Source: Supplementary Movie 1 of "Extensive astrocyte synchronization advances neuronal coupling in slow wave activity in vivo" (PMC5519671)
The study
The authors use transgenic rats carrying the calcium sensor GCaMP2 under the CAG promoter to image calcium in astrocytes and neurons, and ask how the two cell networks relate during slow wave brain activity. The main experiments are in anaesthetised animals; this movie is from cultured slices.

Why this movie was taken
It is part of the basic test of the sensor with drugs. It shows an organotypic hippocampal slice culture, prepared from 6-day-old rats, with 1 mM ATP applied through the bath. GCaMP2 is the only marker (green, with the brightest pixels yellow to white; brighter when intracellular calcium rises). The paper reports the sensor in astrocytes and interneurons, but no label in the frames tells the two apart. Single panel, 379 frames, 512 by 512 pixels, scale bar 50 µm. Imaging was confocal or two-photon; which one was used here is not stated. The frame interval and the moment of ATP addition are not given, and no clock is printed.

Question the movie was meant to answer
Does GCaMP2 fluorescence change when ATP is applied, and if so in which cells and with what time course?

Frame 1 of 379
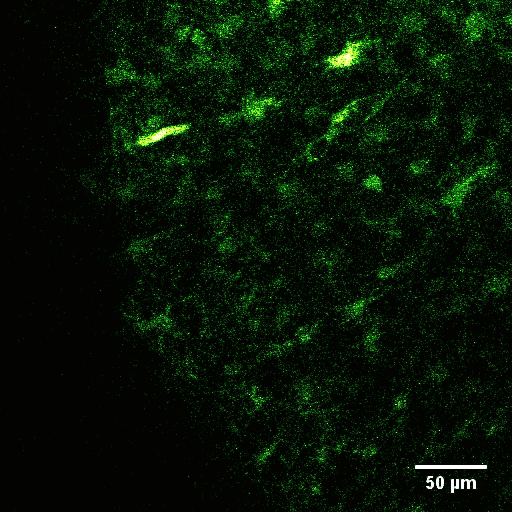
This hippocampal slice culture keeps neurons and glia together in living tissue, and the frame catches its margin, where sensor-bearing cells give way to an almost signal-free area that is probably beyond the tissue. The cells carry GCaMP2, in which calcium-bound calmodulin grips the M13 peptide and brightens the attached GFP. Astrocytes normally hold cytosolic calcium low by pumping it into the endoplasmic reticulum and out of the cell. In other preparations, ATP acts on their Gq-coupled P2Y receptors, and the resulting IP3 releases that store; ATP also opens P2X channels, and 1 mM is high enough to engage even the low-affinity P2X7. The bath application tests whether these cells respond in this way, and whether they do so together or in sequence.

For now most cells appear to be at rest, with somata and short processes only faintly above the background. A few stand out, notably a slender cell about 35 µm long near the margin and a broad soma deeper in, while another cell extends a thin process that curves around a dark space. One frame cannot say whether the bright cells have high calcium or simply more sensor. Shape alone does not separate astrocytes from interneurons, and I am assuming ATP has not yet arrived.

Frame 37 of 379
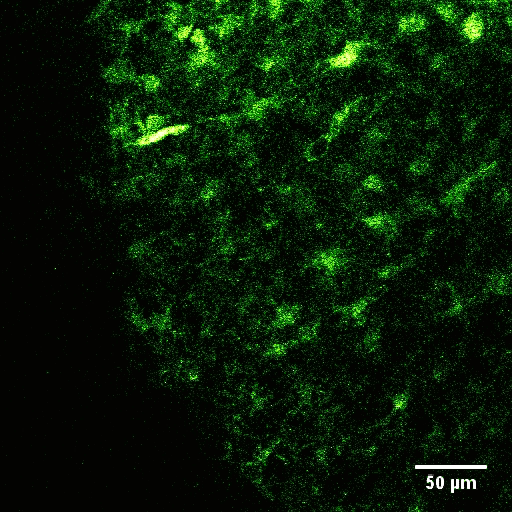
Many cells in the slice now raise their calcium, probably because ATP has reached them. Through about frame 30 the population stayed at its resting level with no clear transient, which gives this slice its own quiet baseline. A branched cell at the lower margin brightens first, around frames 32 to 34, then single somata further in. By frame 37 GCaMP2 has brightened in a cluster of somata at the upper margin, a rounded soma in the upper, inner slice and scattered mid-slice cells, together about a fifth of the tissue. The lower-margin flash has mostly faded by then, so the response is uneven so far, perhaps through differences in ATP arrival, receptor number or sensor level. So abrupt an onset in separate cells fits P2Y-driven store release, which in astrocytes regenerates once IP3 receptors open, but P2X entry or signals from neighbours could contribute.

The slender cell and the broad soma, bright from the start, show no clear increase. They may carry more sensor or have raised resting calcium, and the slender one is too near saturation to judge. All cells keep their starting positions, so sideways movement does not explain the change.

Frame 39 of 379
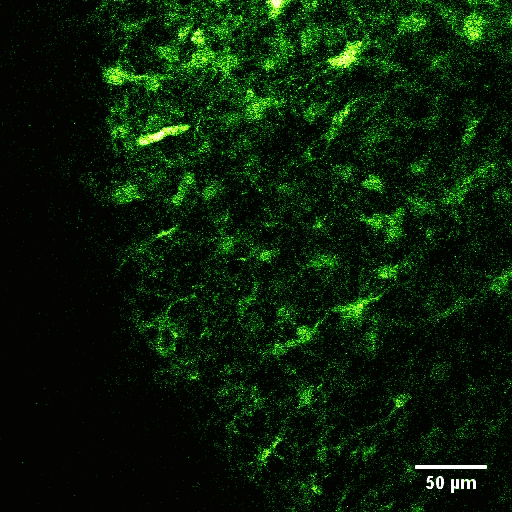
The calcium response is recruiting cells one after another, and the earliest responders are already falling, so the set of bright cells changes from frame to frame. About two fifths of the tissue has now responded, roughly twice the share two frames ago. A soma with a process at the upper margin, a cell at the top edge and two somata below the slender cell rise abruptly to about two to three times their resting GCaMP2 signal, while the lower margin, with a small elongated cell, joins in.

Two mid-slice somata that were bright at frame 37 fade. Each stays in its place, so a short first spike fits best: IP3 receptors open, calcium feeds back to close them, and pumps clear the cytosol. The tissue does not shift sideways, and the thin process curving around the dark space keeps its average signal, which weakens movement in depth as the cause. Resting GCaMP2 is dim here, so a cell can sink almost out of sight simply because its calcium falls.

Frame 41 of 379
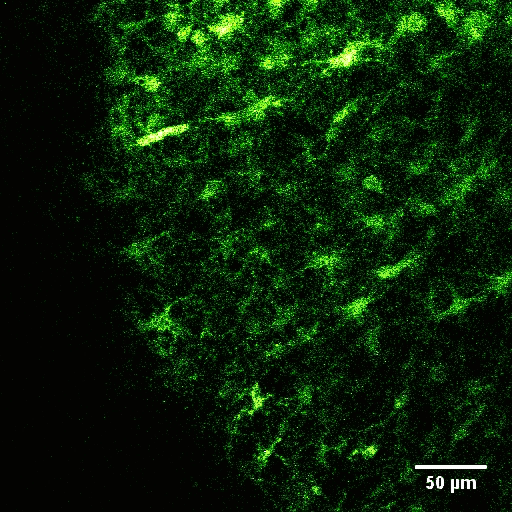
Individual cells now spike and recover within a few frames while the slice as a whole keeps gaining calcium. Between frames 39 and 41 the soma with a process at the upper margin falls back close to rest as its neighbour brightens again, and two somata below the slender cell also return to rest, yet the average signal of the tissue keeps climbing and more than half of it has now responded. Neighbours moving in opposite directions at fixed positions are what independent calcium spikes would give, each cell emptying and refilling its own store.

The branched cell near the lower margin lights up in its soma and arms together, to about three times its resting level. Its branching suggests glia without proving it. Long processes also appear beside the broad soma, probably as calcium rises in them. The slender cell and the curved process keep their brightness and place, so a change of focal plane is not needed to explain the exchange, though small depth movements cannot be excluded.

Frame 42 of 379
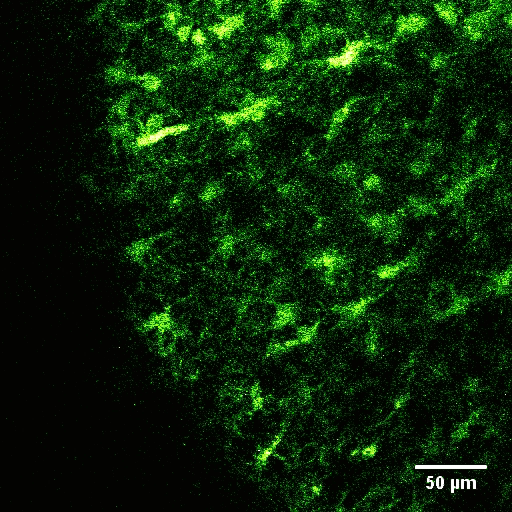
More mid-slice cells fire within a single frame step, so the calcium response is still spreading. A rounded soma in mid-slice jumps from under twice to about four times its resting GCaMP2 signal, and the elongated cell beside it nearly doubles. The elongated cell inward of the slender one brightens along its outer arm, while its inner soma has barely begun to rise, so calcium in this cell probably starts in the arm, although a second overlapping cell remains possible.

A star-shaped mid-slice cell brightens in soma and lower process together, as store release filling one cytoplasm would make it. The branched cell near the lower margin dips after its first rise and its arms become less distinct, consistent with calcium falling again between spikes. Cells here rise and fall in different directions at the same step, so each seems to follow its own release cycle rather than a common command.

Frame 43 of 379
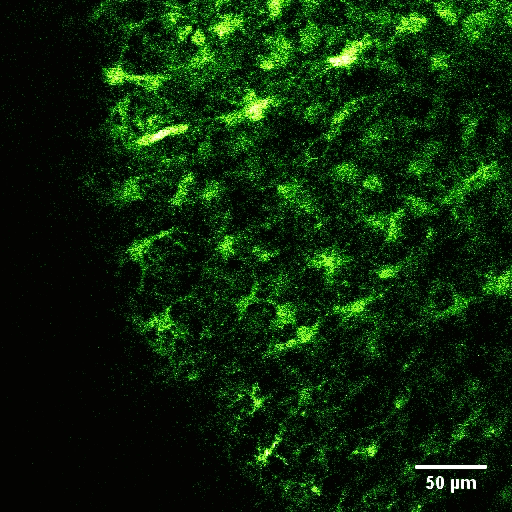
Cells at the upper margin fire a second calcium spike, so repeated release is now visible in the same cells. The soma with a process at the upper margin, near rest two frames ago, returns to more than three times its resting signal, while its neighbour simply stays bright. Two somata below the slender cell also rise again, as IP3 receptors recovering from calcium feedback and a partly refilled store would allow. A marginal cell continues to gain calcium and shows a fine process arching around a dark space.

In the elongated cell, the outer arm dims just as the inner soma brightens strongly. This order suggests calcium release passing from arm to soma, though two overlapping cells could look the same. The star-shaped cell stays bright. Around these spikes the signal of the whole tissue keeps rising, so the response is now both widespread and made of separate cellular events.

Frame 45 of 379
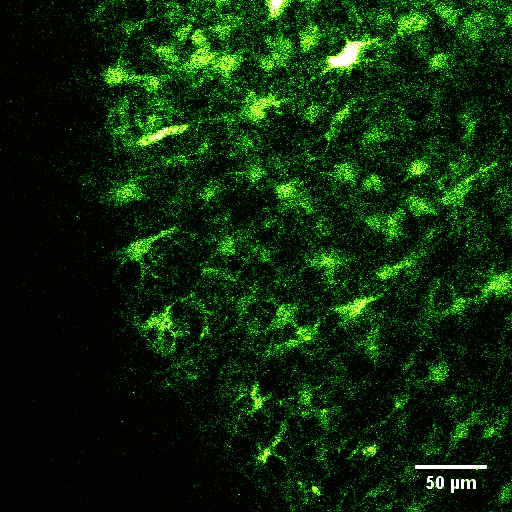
The calcium response now reaches most of the slice: about four fifths of the tissue has brightened and its average GCaMP2 signal is twice the resting level, close to its maximum. Two cells in the upper slice, about 60 µm apart, rise especially strongly. A large soma inward of the elongated cell and a cell at the top edge brighten in place until the sensor saturates in their cores. In the large soma the signal starts at one end and then fills the body, as store release spreading through the cytoplasm would do; P2X entry could add to it. For the top-edge cell this is a second rise after a first spike at frame 39.

The timing still differs from cell to cell. A soma toward the lower, inner part of the slice appears with its own first spike, whereas the elongated cell's inner soma and one soma below the slender cell are falling. Such phase differences suggest that each cell sets its own release cycle under a shared stimulus.

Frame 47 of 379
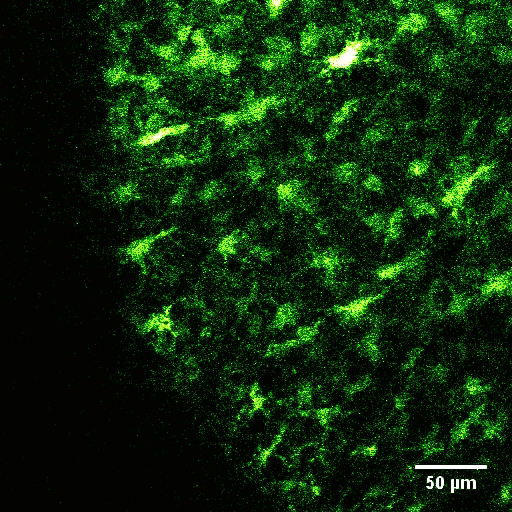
The slice as a whole holds its raised calcium, with a tissue signal still about twice rest, while single cells cycle on top of this plateau. The large soma keeps a saturated core and is fringed by fine processes, probably as calcium rises in them; these make a glial identity plausible, not certain. Its saturated area shrinks slightly by frame 47 and the top-edge cell falls further, as expected if pumps return calcium to the store.

A spindle-shaped cell on the inner side of the slice now responds. Its body and thick process brighten in place to more than twice their resting level, well after the upper-margin cells did. The elongated cell's outer arm brightens again ahead of its inner soma, as it did around frame 42, and a mid-slice soma sharpens with short processes. Responses therefore reach inner cells later than most marginal ones, which would fit ATP penetrating gradually, although cells near the margin may simply respond faster.

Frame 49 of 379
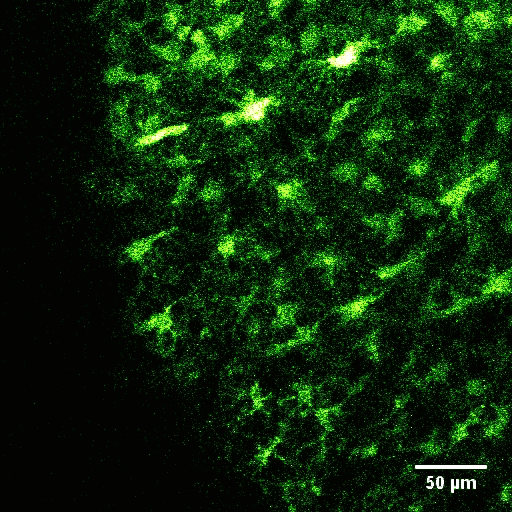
The elongated cell inward of the slender one fires a second, larger calcium rise: its inner soma brightens in place over two successive steps until GCaMP2 saturates, and short processes around it light up too. Its outer arm rose one to two frames earlier, which again suggests release moving from arm to soma. With its first peak near frame 43, this is a repeated event, as IP3-driven release followed by store refilling would give.

The large soma, about 70 µm away, remains saturated in its core, while the top-edge cell drops quickly to near rest, as expected if pumps are clearing its calcium. These staggered courses suggest cells responding individually within the raised tissue signal; a signal passed between neighbours is possible, but these few cells do not show a wave. A small soma in the upper, inner slice rises abruptly, its second spike after a briefer one near frame 44. The spindle-shaped cell stays bright and dips slightly.

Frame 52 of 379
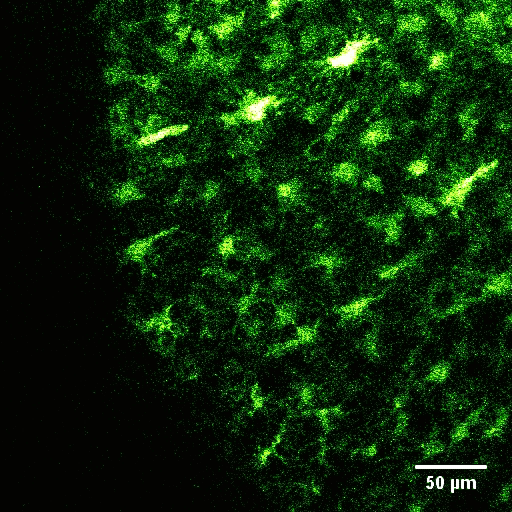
A local group of cells on the inner side of the slice raises its calcium now, later than most marginal cells. Two rounded somata near the spindle-shaped cell brighten stepwise and in place to about three and a half times rest. The spindle-shaped cell dips and then fires again: its thick process brightens first, about a frame ahead of its body, until both are bright at frame 52. Release beginning in the process and then filling the cell body would give this order, with P2X entry a possible addition. These neighbours lie within about 70 µm, so shared ATP arrival or signalling between them is possible, but they show no clear order of spread.

The large soma's saturated core widens again after a small dip, so it too is cycling rather than simply falling. The elongated cell's soma stays saturated as its outer arm fades, and several upper-margin cells dim. The tissue signal as a whole remains about twice rest.

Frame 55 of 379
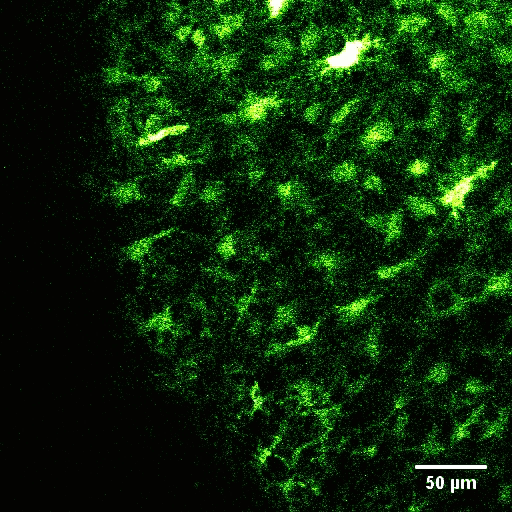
The elongated cell's inner soma lowers its calcium now, while the large soma and the top-edge cell, both within about 75 µm of it, go the other way. Its GCaMP2 falls over successive frames from saturation to a moderate level, yet the soma keeps its outline and stubby processes, as expected when pumps return calcium to the store.

The top-edge cell saturates again, its third rise after those at frames 39 and 45, so it is oscillating. The large soma's saturated area widens, and the spindle-shaped cell is at its brightest in the body, although saturation hides the true levels. A slanted cell below the slender one brightens too; it has already spiked near frames 39, 43 and 48, so it fires repeatedly at a lengthening interval. The slice as a whole is at or near its maximum signal, slightly more than twice rest. Many cells thus oscillate out of step on a shared plateau, which fits a common drive acting on separate stores.

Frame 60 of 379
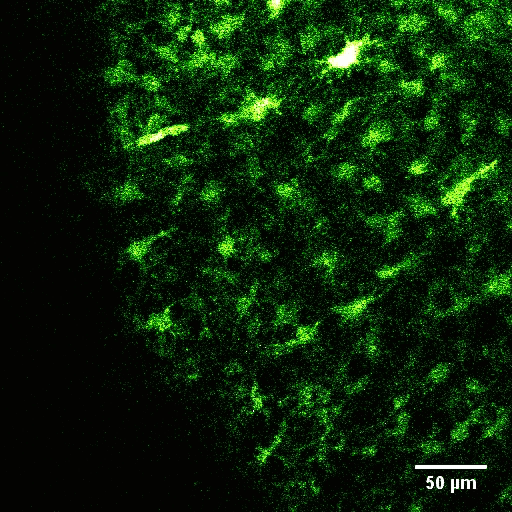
The slice begins to lose calcium as a whole, and several of the strongest responders fall with it. The average tissue signal drops by about a tenth from its plateau. The spindle-shaped cell dims in small steps from near saturation to a moderate level, yet its body, thick process and short basal process all stay in place, as expected if SERCA and plasma-membrane pumps clear the cytosol after release slows. The top-edge cell and the large soma also lose some of their saturated area. Receptor desensitisation or ATP breakdown by ectonucleotidases could end the drive, but this movie tests neither.

Single cells keep firing against this decline. The elongated cell's inner soma falls nearly to rest at frame 57, then brightens again with its outer arm, the start of a third calcium rise. A soma inward of the large one spikes from frame 59, its second event after a weaker one near frame 52. Both keep their places, so renewed store release is the simplest reading.

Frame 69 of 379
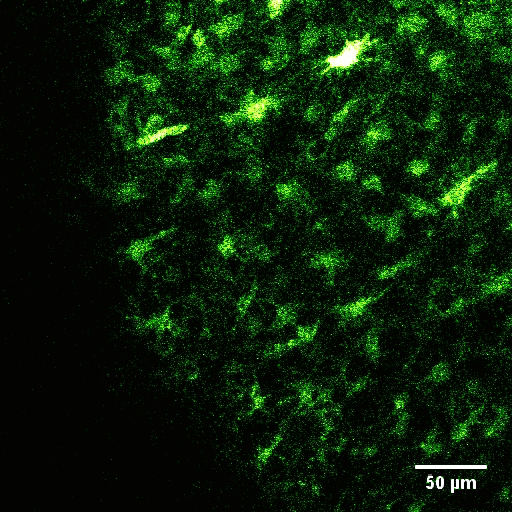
Calcium keeps declining across the slice, with the tissue signal falling from nearly twice rest to about 1.6 times, while the main responders continue to cycle. The elongated cell's soma completes its third rise, peaking near frames 62 to 64 and then dimming. The large soma dips near frame 64 and brightens again by frame 69, and the top-edge cell falls until about frame 65 and recovers, so these cells, within about 75 µm of one another, are out of step. Only the spindle-shaped cell holds a nearly level, moderate signal in its body and process, where release or entry may roughly balance pumping.

The soma inward of the large one falls back to its resting level by about frame 68, ending a spike of roughly ten frames. Its neighbours persist in place, so calcium clearance explains its disappearance well. The slow general decline beneath these cycles would fit a weakening ATP drive, with receptors desensitising or ATP being broken down, though neither is tested here.

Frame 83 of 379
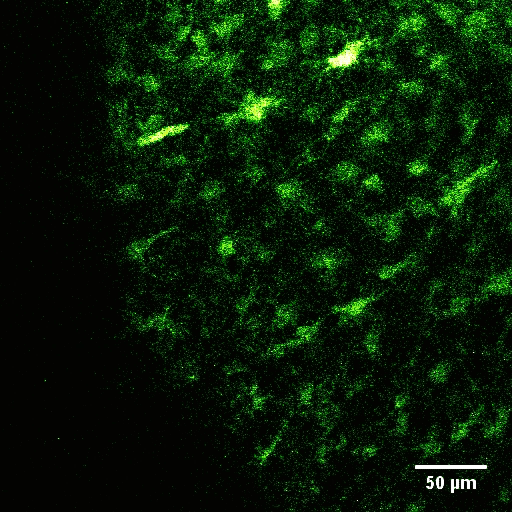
The main responders go through further calcium cycles as the slice's average signal sinks to about 1.4 times rest. The large soma stays bright to about frame 78, then its saturated core shrinks and becomes patchy by frame 83 while the cell body keeps its place. Since it also dipped near frames 49 and 64 and recovered each time, this is probably another trough of an oscillation rather than the end of its response. The elongated cell's soma does the reverse: it falls to little above rest near frame 75 and climbs again by frame 83.

A soma inward of the large one, silent at frame 69, spikes again around frame 80, about twenty frames after its last event. The spindle-shaped cell dims slowly. Cells along the outer and lower margin fade most; pumping would do this, but the slender cell dims as well, so bleaching or a slow shift in depth probably contributes there. Neighbouring cells remain out of phase, with no wave among them.

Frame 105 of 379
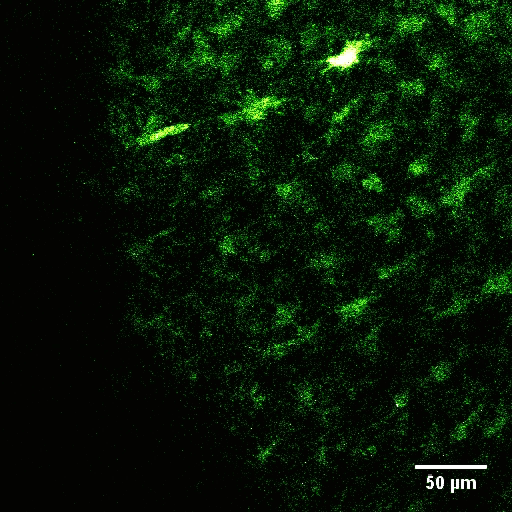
The spindle-shaped cell fires a distinct calcium transient after its long plateau. Its GCaMP2 climbs along the body and thick process from about frame 90, peaks around frames 94 to 98, and drops below its starting level by frame 105. Most rounded neighbours keep their shape and brightness, so movement in depth is a weaker explanation. Renewed release from a refilled store, followed by pumping, fits this; P2X entry could add to the rise.

The large soma, about 120 µm away, reaches a trough near frame 88 and regains its full saturated core by frame 100, its fourth rise after those near frames 45, 56 and 73. The elongated cell's soma peaks near frame 86, its fourth maximum, falls to rest by frame 98 and starts up again. In both cells the gaps between peaks lengthen, from about 10 frames to 20 or more, as would happen if falling IP3 slows each new release. Shared timing of the large and spindle-shaped cells may be coincidence, as no wave links them. Cells near the outer margin fade gradually, through bleaching, displacement or lower calcium.

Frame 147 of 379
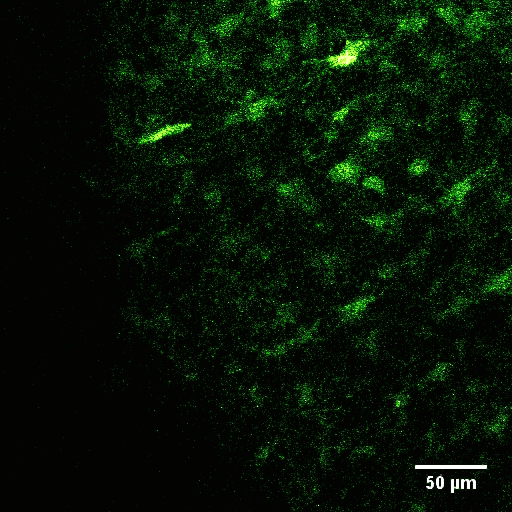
Individual cells now fire separate calcium transients, probably oscillations driven by repeated store release and refilling. The elongated cell's inner soma and stubby processes saturate GCaMP2 near frames 110 to 112 and are dim again by frame 119, when the spindle-shaped cell, about 150 µm away, fires in turn. There the signal starts in the thick process and travels into the body, covering roughly 30 µm in about four frames, so calcium release passes along the cell. In mouse hippocampus in vivo, astrocytic signals can likewise move from processes to soma (PMC11089000). The cell fires again near frame 140, more weakly and in the same order. With its peak near frame 97, this makes three rises roughly 22 frames apart. Calcium feedback closing IP3 receptors, then SERCA reloading the store, could set such a rhythm.

Cells between these two keep their shape and brightness, which argues against focus and an intercellular wave. The large soma loses its saturation and falls slightly below its starting level near frame 115, then settles close to it. The slice's average signal has returned to rest by about frame 135. A rounded mid-slice soma brightens alone by frame 147.

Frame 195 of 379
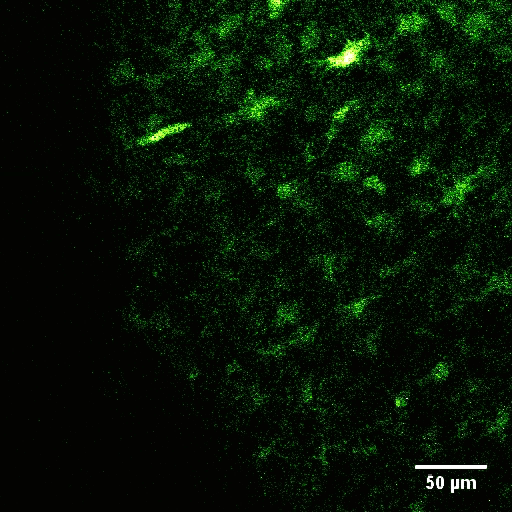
The slice is now near its resting level, and its calcium activity consists of isolated events in single cells. The rounded mid-slice soma that brightened alone at frame 147 is faint by frame 155, while the small soma touching it holds its shape and brightness, so a brief transient ended by calcium pumping fits well. It recovers later, with a smaller rise near frame 184.

The spindle-shaped cell fires again, first in its thick process near frame 182 and about two frames later, more weakly, in its body. GCaMP2 no longer saturates, and the event comes about 43 frames after the last, so the 22-frame rhythm does not continue. Less IP3 drive, from receptor desensitisation or ATP breakdown, could slow and shrink such cycles. At almost the same moment the elongated cell's outer arm flashes to over twice its resting signal for two to three frames, but its inner soma does not follow, so this event stays local.

The large soma brightens slowly from about frame 180. Frame 167 is a repeat of frame 1 in the file, so its momentary change is not biological.

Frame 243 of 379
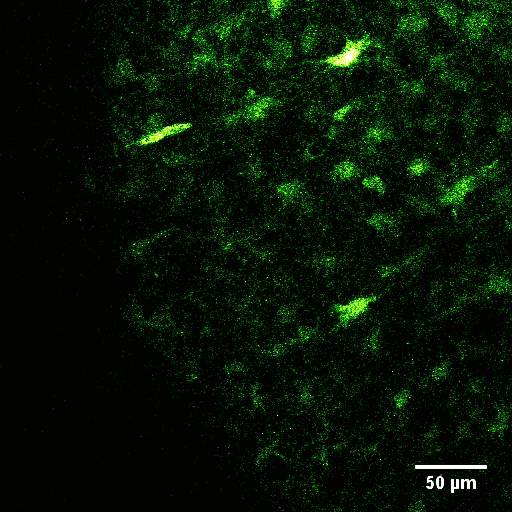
A lower mid-slice cell that has been quiet since its first response now raises its calcium sharply. Its soma stays near rest until about frame 240, then GCaMP2 brightens across the whole body and both tapered ends to nearly three times rest by frame 243. The cell was already visible in the same place, and its neighbours barely change, so store release filling the cytoplasm fits better than movement into focus; P2X entry could add to it. It is not alone in firing late: another lower mid-slice cell brightens near frame 201, the rounded mid-slice soma near frame 206, and a small soma nearer the margin for about three frames at frame 221. Such scattered single events suggest cells reaching their own release threshold, either under lingering ATP or spontaneously.

The spindle-shaped cell fires again near frame 225, its process slightly ahead of its body, about 43 frames after its last event. The elongated cell's inner soma rises modestly at the same time, which hints at a common signal, though no wave links them. A small cell near the upper margin pulses around frames 200 and 223. The large soma stays bright and only partly saturated.

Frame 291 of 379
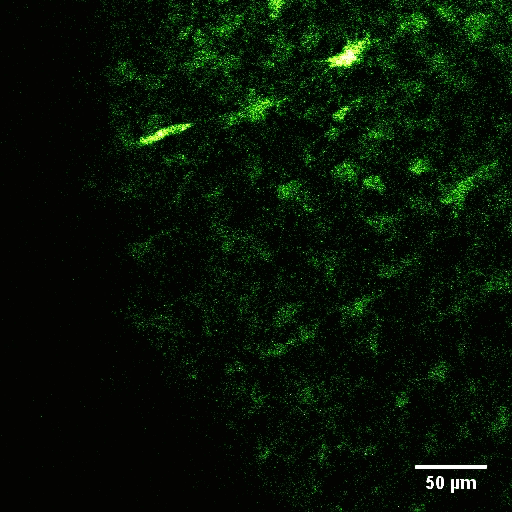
The lower mid-slice cell ends its calcium rise quickly: GCaMP2 peaks just after frame 243 and is back at or slightly below rest by frame 251, and no second rise follows. Its body stays faintly visible in place, so pumping calcium back into the store and out of the cell explains the dimming better than loss of focus. So brief a solitary event resembles a single burst of store release rather than sustained P2X entry, though these frames cannot separate the two.

The spindle-shaped cell then fires again. Its process brightens near frame 272 and its body two frames later, and both are dimmer than before by frame 283, while nearby rounded somata change little. Release thus still runs from process to body late in the recording, from a store that can still refill. The small cell near the upper margin pulses around frames 253 and 275, at its own pace of roughly 22 to 30 frames. The elongated cell shows no comparable burst, which weakens the common signal I suggested at frame 243. The large soma stays steadily bright.

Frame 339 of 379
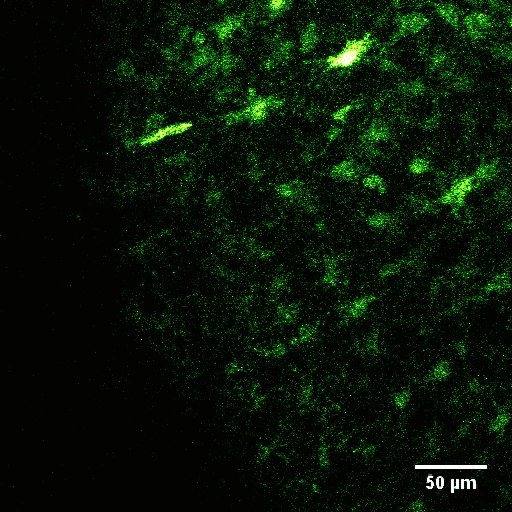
Scattered calcium transients continue in single cells, with no wave. The elongated cell's inner soma fires briefly near frame 304, to about 1.7 times rest, in place and for only a few frames. A rounded soma in the upper, inner slice rises to over twice rest around frames 300 to 305 and then falls back to rest by about frame 313, and a branching cell in the lower mid-slice brightens modestly near frame 310. The small cell near the upper margin pulses around frames 306 and 336. These fixed sites and separate times fit individual store release, though whether ATP still drives it cannot be told.

The spindle-shaped cell dips around frame 313, then its body and process brighten near frames 324 to 329, in a weaker event whose order is unclear. From about frame 320 the inner part of the slice also brightens slowly as a whole, while the outer margin stays dim. A gentle calcium rise or a slow shift in depth could do this. The large soma continues to brighten gradually.

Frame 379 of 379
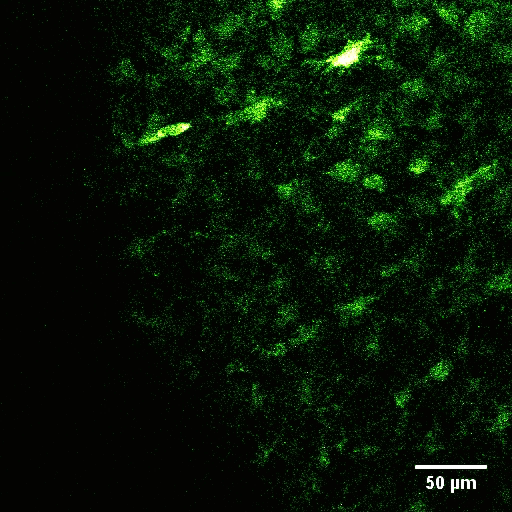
Several cells fire brief calcium transients in turn as the recording ends. A branching cell in the lower mid-slice brightens through its body and short arms from frame 351, reaching over two and a half times rest, and is faint again by frame 359. It lies nearly 40 µm from the cell that fired at frame 243, so it is a different cell. The rounded mid-slice soma follows at frames 353 to 358 with its strongest event, about four times rest. A branched cell closer to the lower margin fires around frames 365 to 371, and a rounded soma in the upper, inner slice brightens near frame 373. Nearby cells change little each time. Store release followed by pumping fits all four, and no wave connects them.

The spindle-shaped cell fires once more, its process near frames 346 to 348 and its body a few frames later. The inner slice brightens slowly until about frame 358 and then fades slightly, while the outer margin stays well below its starting level; slow calcium change and slow displacement both remain possible.

Overall, a widespread rise gave way to separate, repeated events. The quiet start argues that the first rise was evoked, but late events could be spontaneous.

